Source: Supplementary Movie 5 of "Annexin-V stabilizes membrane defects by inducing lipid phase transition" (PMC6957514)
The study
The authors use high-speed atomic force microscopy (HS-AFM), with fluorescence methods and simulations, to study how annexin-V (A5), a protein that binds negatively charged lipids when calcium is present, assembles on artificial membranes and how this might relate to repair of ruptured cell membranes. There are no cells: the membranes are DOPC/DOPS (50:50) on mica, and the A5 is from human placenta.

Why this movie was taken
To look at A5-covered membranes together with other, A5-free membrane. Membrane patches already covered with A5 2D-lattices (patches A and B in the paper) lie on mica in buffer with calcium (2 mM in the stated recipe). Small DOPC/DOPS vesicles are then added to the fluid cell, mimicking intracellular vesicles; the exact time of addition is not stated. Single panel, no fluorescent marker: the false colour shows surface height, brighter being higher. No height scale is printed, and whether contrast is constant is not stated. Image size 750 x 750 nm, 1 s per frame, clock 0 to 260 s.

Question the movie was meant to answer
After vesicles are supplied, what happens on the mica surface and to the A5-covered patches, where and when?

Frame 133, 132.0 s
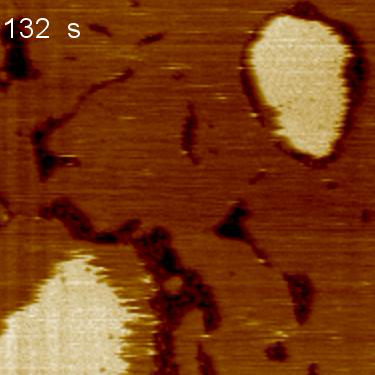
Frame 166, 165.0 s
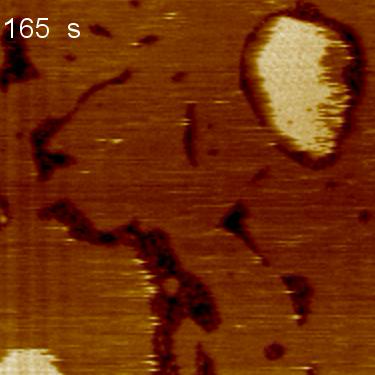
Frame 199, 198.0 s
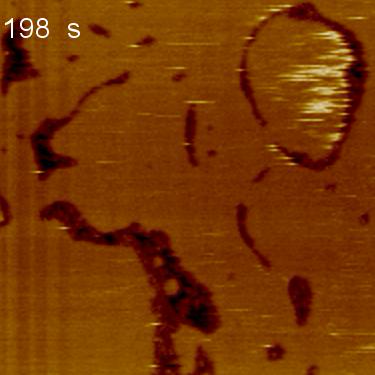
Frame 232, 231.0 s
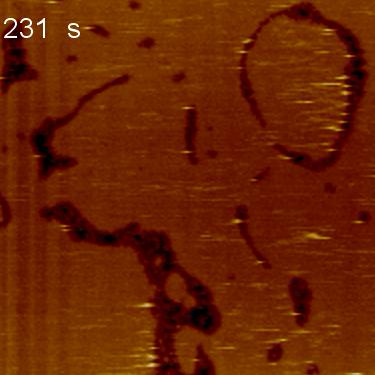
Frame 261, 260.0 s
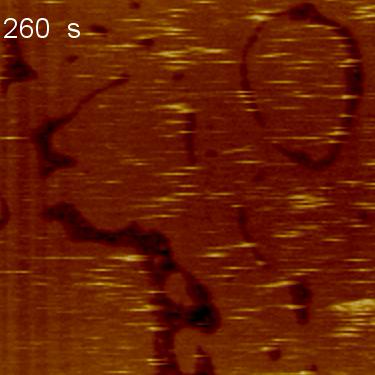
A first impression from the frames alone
Streaks crowd inside and just outside the bridge during the smaller lattice's collapse. Frames: at 193 s several streaks lie at the bridge and on the sheet immediately beyond it, while the nearby open sheet has few. At 185 and 198 s this spot is much quieter. Inference: this may be a burst of mobile A5 leaving through the neck, the nearest thing here to direct evidence of the exit route. The notes mostly infer that route from where lattice was lost. It rests on sparse frames, and streaks could also come from the tip.

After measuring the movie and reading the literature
Protein streaks near a membrane gap, not export
Bright streaks from fast-moving annexin bunch beside a small membrane bridge in 2 of 13 scans, but similar or larger bunches appear where the surrounding gap is closed and none of them follows the loss of the annexin lattice, so the streaks do not show protein leaving through the bridge.

What could not be tested comes first. There is one island with one bridge in one movie; no other movie opened has such a neck; and single-line streaks carry no direction. So nothing here can show export directly, and the indirect tests come out against it.

Annexin-V (A5) off its lattice moves too fast to be imaged and appears as short streaks along the scan line. The source paper says this for the movie and an earlier paper in general. The first reader saw streaks crowd at the bridge at 193 s and suggested a burst of A5 leaving.

The crowd is real in 2 of 13 scans. At 193 s streaks fill 29% of the bridge and 20% of the sheet just outside, against 0.3-2.8% in control boxes; 190 s is similar. The same scan lines are mostly quiet elsewhere. Without those two scans the excess is gone, and the area is busier later, at 200-215 s.

It is not special to the bridge. Of ten sectors around the ring, the gap is the busiest in 2 of 13 scans and the upper-left, where the moat is thin but closed, in 6 of 13. A hidden contact there cannot be ruled out. Streaks at the gap never rise with lattice loss, at any lag within 6 s or any of five thresholds, nor with lattice lying just inside the gap. In favour of something extra, the 193 and 190 s bursts rank 3rd and 7th of 510 sector-scans and exceed most matched edges.

A plainer pattern covers most of it. From 187 s on, streaks are denser left than right of 13 of 13 defects (11 of 13 in the two earlier epochs). Pooled, this is 5.0% against 0.27%, with 0.9% in open sheet. Inside the ring, remaining A5 sits at the right wall. The sheet beyond the bridge lies left of a moat limb and a small defect. Movie 4 shows right-half excess in 16 of 16 filling frames; Movie 1 is shifted right in 19 of 19 sampled frames but upward even more, so the scan axis is not the whole story. The bias begins before most A5 is released and does not grow steadily, and sheet above and below defects is also raised. Tip drag or feedback is therefore an inference, though tip-induced movement is a published caveat.

Verdict: cluster confirmed for two scans; crowding as a sustained, bridge-specific event and export not supported. The paper already reads stripes as mobile A5 and marks this contact site. What is left is a count of where streaks gather in one movie.

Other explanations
1) Packets of A5 exported through the neck at 190 and 193 s (about 12%). For: cluster spans the gap and the sheet beyond; at 193 s lattice just inside the gap is 340 px, the most since 179 s; both bursts rank in the top 7 of 510 sector-scans. Against: 2 of 13 scans; upper-left sector busiest in 6 of 13; never a positive link to loss at five thresholds; gap bursts at 203-204 s while area was recovering; at 190 s only 28 px of lattice near the gap. Inflow would look the same. This does not say that A5 never leaves by the neck.
2) Leakage at the thin upper-left moat too (not separately scored): it was shallow at 140-150 s (-24) and later -54 to -71, so a hidden second contact there is not excluded. If so, the upper-left bursts would be a weaker counter-example.
3) Pure tip or feedback noise (about 12%). For: strong left-right bias, already 2.55 vs 0.21% at 89-96 s, before most A5 was released; some left bias in A5-free Movie 2. Against: bursts limited to short x ranges of otherwise quiet lines; open-sheet streaks rise from 0.3-0.4% (89-104 s) to 2.5% (216-250 s).
4) Chance bunching picked out by sampled stills: overlaps the best explanation; 1 of the 3 stills the first reader compared (185, 193, 198 s) was a burst.

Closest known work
Nearest: PMC6255864 (opened), HS-AFM of annexin-V on DOPC/DOPS. Same: mobile A5 appears only as streaks along the fast-scan axis; streak abundance approximates coverage but suffers from parachuting and tip-induced movement. Differs: no neck or gap-bounded island, no side bias in the passages read. PMC6957514 (source, opened): stripes = mobile A5, contact site marked; no burst or route. PMC7368039 (opened in part): nanotube porins by HS-AFM, nothing relevant in the passages. PMC9778525 (title and opening only). Searches on membrane constrictions and on tip-driven accumulation gave nothing closer by title and opening. What is left as new: only the count of where streaks gather in this one movie (left of gaps, at the closed upper-left moat, and twice at the bridge).

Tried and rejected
Whole-line tip noise: not supported by the same-line profile. Drift: under 1 px. Sustained excess at 187-199 s: rejected, driven by two scans. Positive link to loss: none at lags -6 to +6 s or at five thresholds. Link to lattice just inside the gap: none over the series. The detector is not blind: it finds the visible 193 s cluster and the edge streaks. A rectangular upper-left box was contaminated by lattice before 188 s and replaced by a ring shell. Sectors in a check overlapped; a check repeats the ranking with non-overlapping ones. My first by-eye reading of Movie 1 as unbiased was wrong: 19 of 19 frames are shifted right, and up. Movie 2 judged unclean as control. Movie 3 and Movie 7 not examined. The negative rho is not read as biology because area partly recovers after 200 s.

